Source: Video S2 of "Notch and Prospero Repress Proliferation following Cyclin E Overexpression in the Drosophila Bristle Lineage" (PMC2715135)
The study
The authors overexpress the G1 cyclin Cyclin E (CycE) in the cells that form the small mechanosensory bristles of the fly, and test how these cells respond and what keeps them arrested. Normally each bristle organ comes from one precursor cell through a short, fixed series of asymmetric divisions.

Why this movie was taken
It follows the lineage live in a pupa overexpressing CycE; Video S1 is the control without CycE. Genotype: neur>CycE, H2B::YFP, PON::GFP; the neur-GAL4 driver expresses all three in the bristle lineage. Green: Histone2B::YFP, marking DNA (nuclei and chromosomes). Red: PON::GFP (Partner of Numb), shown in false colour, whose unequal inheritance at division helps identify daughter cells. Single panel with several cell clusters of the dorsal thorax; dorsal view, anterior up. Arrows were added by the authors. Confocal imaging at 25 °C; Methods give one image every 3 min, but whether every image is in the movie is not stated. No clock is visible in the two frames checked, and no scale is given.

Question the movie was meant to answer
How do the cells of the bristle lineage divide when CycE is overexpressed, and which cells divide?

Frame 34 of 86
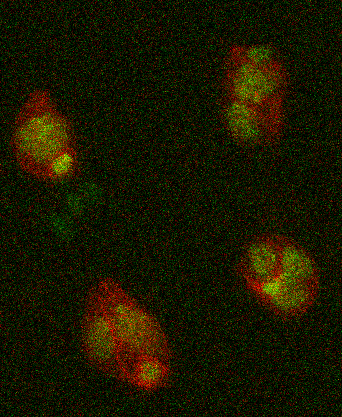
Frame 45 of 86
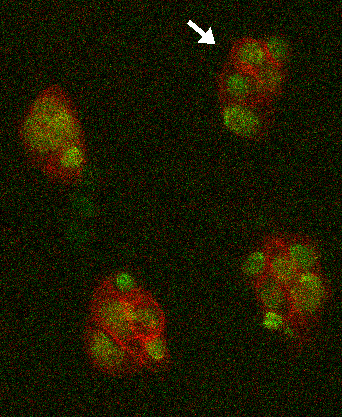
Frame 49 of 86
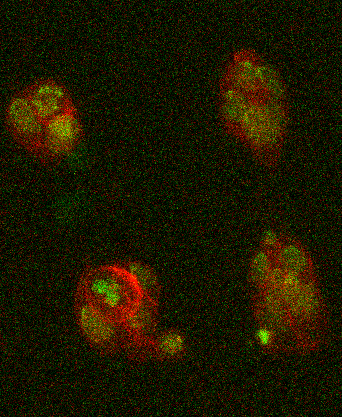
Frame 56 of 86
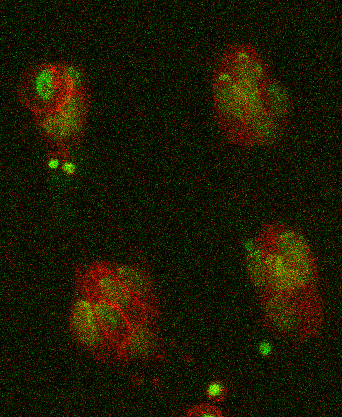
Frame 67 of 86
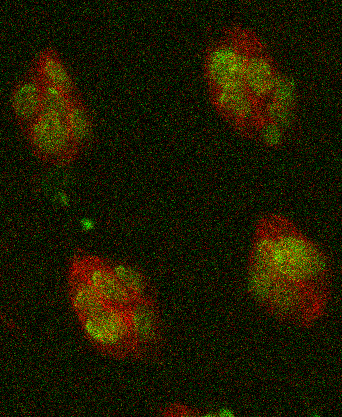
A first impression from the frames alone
Extra-mitosis polarity follows the pIIIb daughters and is mirror-reversed in one lineage. Frames: in the anterior right, posterior left and anterior left lineages the PON crescent or PON-rich side lies toward one lateral-anterior side, where the pIIIb-derived nuclei sit (frames 42, 49, 56). In the posterior right lineage those nuclei lie on the opposite side, and the PON-rich chromosome mass is on that opposite side too, with a nearly transverse anaphase (frame 42). The earlier pIIa divisions ran mostly front to back. Established: in controls pIIa's crescent is anterior and faces pIIb. Inference: the extra mitosis may read a contact with sister cells rather than the tissue's planar axis. That would mean a neighbour cue outlasts the normal programme and is re-used when CycE forces a division.

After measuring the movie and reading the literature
Forced extra division points toward its neighbouring cousin cells
In one fly pupa whose bristle cells were forced to divide once more, the fate marker in 4 of 4 future shaft cells gathered on the side nearer their neuron-making cousins than the body's front, including one cluster with the cousins on the opposite flank; whether the cousins cause this was not tested.

The causal test, removing or moving the pIIIb daughters, cannot be run on these files, and the other two movies cannot test the extra division. What follows is geometry in four cells of one pupa.

In the fly bristle lineage the front cell, pIIb, and its rear sister, pIIa, divide in a set order. Excess Cyclin E makes the future shaft cell, a pIIa daughter, divide once more. The reader saw the PON crescent of this division lie toward the pIIIb daughters, with one cluster mirror-reversed. Both are there.

I followed each lineage frame by frame and measured the crescents. Three point right or right-anterior (10 to 26 degrees, image right being 0); the posterior right one points left and slightly back (-153). In 4 of 4 the crescent is nearer the pIIIb daughters (16° on average) than the body's anterior (84°). PON is inherited unequally in 4 of 4. Red is already somewhat higher on the contact side, but the ratio rises in 4 of 4 when the crescent forms.

The reversal starts earlier. In the reversed cluster the pIIb daughters already sat on the left, and its ordinary pIIa crescent already tilted left. The simplest reading is that the shaft cell repeats its mother's behaviour.

Several results weaken a sister rule. Three clusters share one sister direction, so only one discriminates; shuffling partners ranks the true pairing joint 4th of 24. On the later daughter-to-daughter axis, the cell's own pIIa axis predicts better in two of four lineages, and the direction away from the socket cell predicts better in one and ties in another. Ordinary pIIa crescents favour the pIIb daughters clearly in only 2 of 4. The single control crescent is 3° from anterior and 27-44° from the pIIb daughters. Polarity inherited from pIIa and turned with the cluster remains possible, although two crescents moved 55 and 66° from their pIIa direction.

The source paper already says the shaft cell 'behaves as its mother cell, pIIa', with Numb at 'the anterior pole' in 14 cells. Its Figures S2 and 3A show crescents on the sheath and neuron side; the passages read do not state this. A 2002 study, known here only by title and citation, linked E-cadherin to division orientation in this lineage. Neuroblasts track their last-born daughter, shown by ablation.

I judge the geometry real in these four cells and the contact cue somewhat less likely than not: a modest extension of a known rule.

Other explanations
1. Tissue planar axis (anterior) alone. Against: crescents 64-117° off in 4 of 4 extra mitoses. For: the one control pIIa crescent is 3° off, and the paper calls the crescent anterior in 14 cells. About 5% as sole cue here.

2. Inherited memory: cortex that carried the pIIa crescent stays polar and turns with the cluster. For: on the daughter axis it beats sisters in AR and PL (15 and 14 against 39 and 56°) and ties in AR by crescent. Against: PR and AL crescents turn 55 and 66° from their pIIa direction, ending 1 and 10° from the sisters; a turning cluster could still produce this. Not excluded. About 30%.

3. Socket, packing or cell-shape cue. For: away-from-socket fits the PL daughter axis best but one (15°) and ties in AR. Against: mean 78° for crescents. Cell shape not measured. About 15%.

4. Optical stacking of red where cells touch. A pre-mitotic bias exists, but it rises in 4 of 4 and daughters differ in PON 4 of 4. About 5%.

5. Wrong cell in PR. Against: pIIb, pIIa, pIIIb and extra divisions follow in order (frames 6-9, 9-11, 35-39, 40-43). About 5%.

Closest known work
Nearest opened for the finding: PMC2715135 (source), extra shaft-cell mitosis asymmetric with an anterior crescent, 'behaves as' pIIa. Left as new: measured position of the crescent relative to the pIIIb daughters, and one side-reversed cluster, n = 4.

Nearest opened for the mechanism: PMC6138640, neuroblast division tracks the last-born daughter (14° against 24° to the previous axis), and its ablation disturbs this. Same: a relative's position beats the old axis. Differs: cell type, large n, causality tested.

Le Borgne, Bellaiche and Schweisguth 2002, Curr Biol, 'Drosophila E-cadherin regulates the orientation of asymmetric cell division in the sensory organ lineage': not opened, no PMC id found. Title seen as ref 13 of PMC6138640, cited for E-Cad 'involved in orienting mitosis in the fly sensory organ precursor lineage'. From memory, a lead only: concerns normal pIIa and its pIIb contact. If so, only the forced shaft-cell case is new.

PMC2409322 (opened): abdomen, pIIb-derived cell positions vary by zone, pIIa products align with the body axis; no crescents. PMC2637423 (opened): Vang/Fz in the first (SOP) division. PMC2574411 (opened): same markers, no such measurement in the passages read.

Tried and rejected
- Daughter-to-daughter axis: agrees less well (mean about 32°; AR and PL not discriminating or better fit by other axes). Kept and reported as evidence against; movement at anaphase may explain it, but this was not tested.
- Plate normals: unreliable for rounded or tilted plates (AR 42 gave 86 degrees with elongation 1.44), so not used.
- Video S3 as a repeat: no PON channel.
- Optical overlap as a full explanation: insufficient.
- 'Reversal is special to the extra mitosis': rejected; visible at the ordinary pIIa division.
- Seven literature searches found no report of the extra-division orientation; this does not prove novelty.

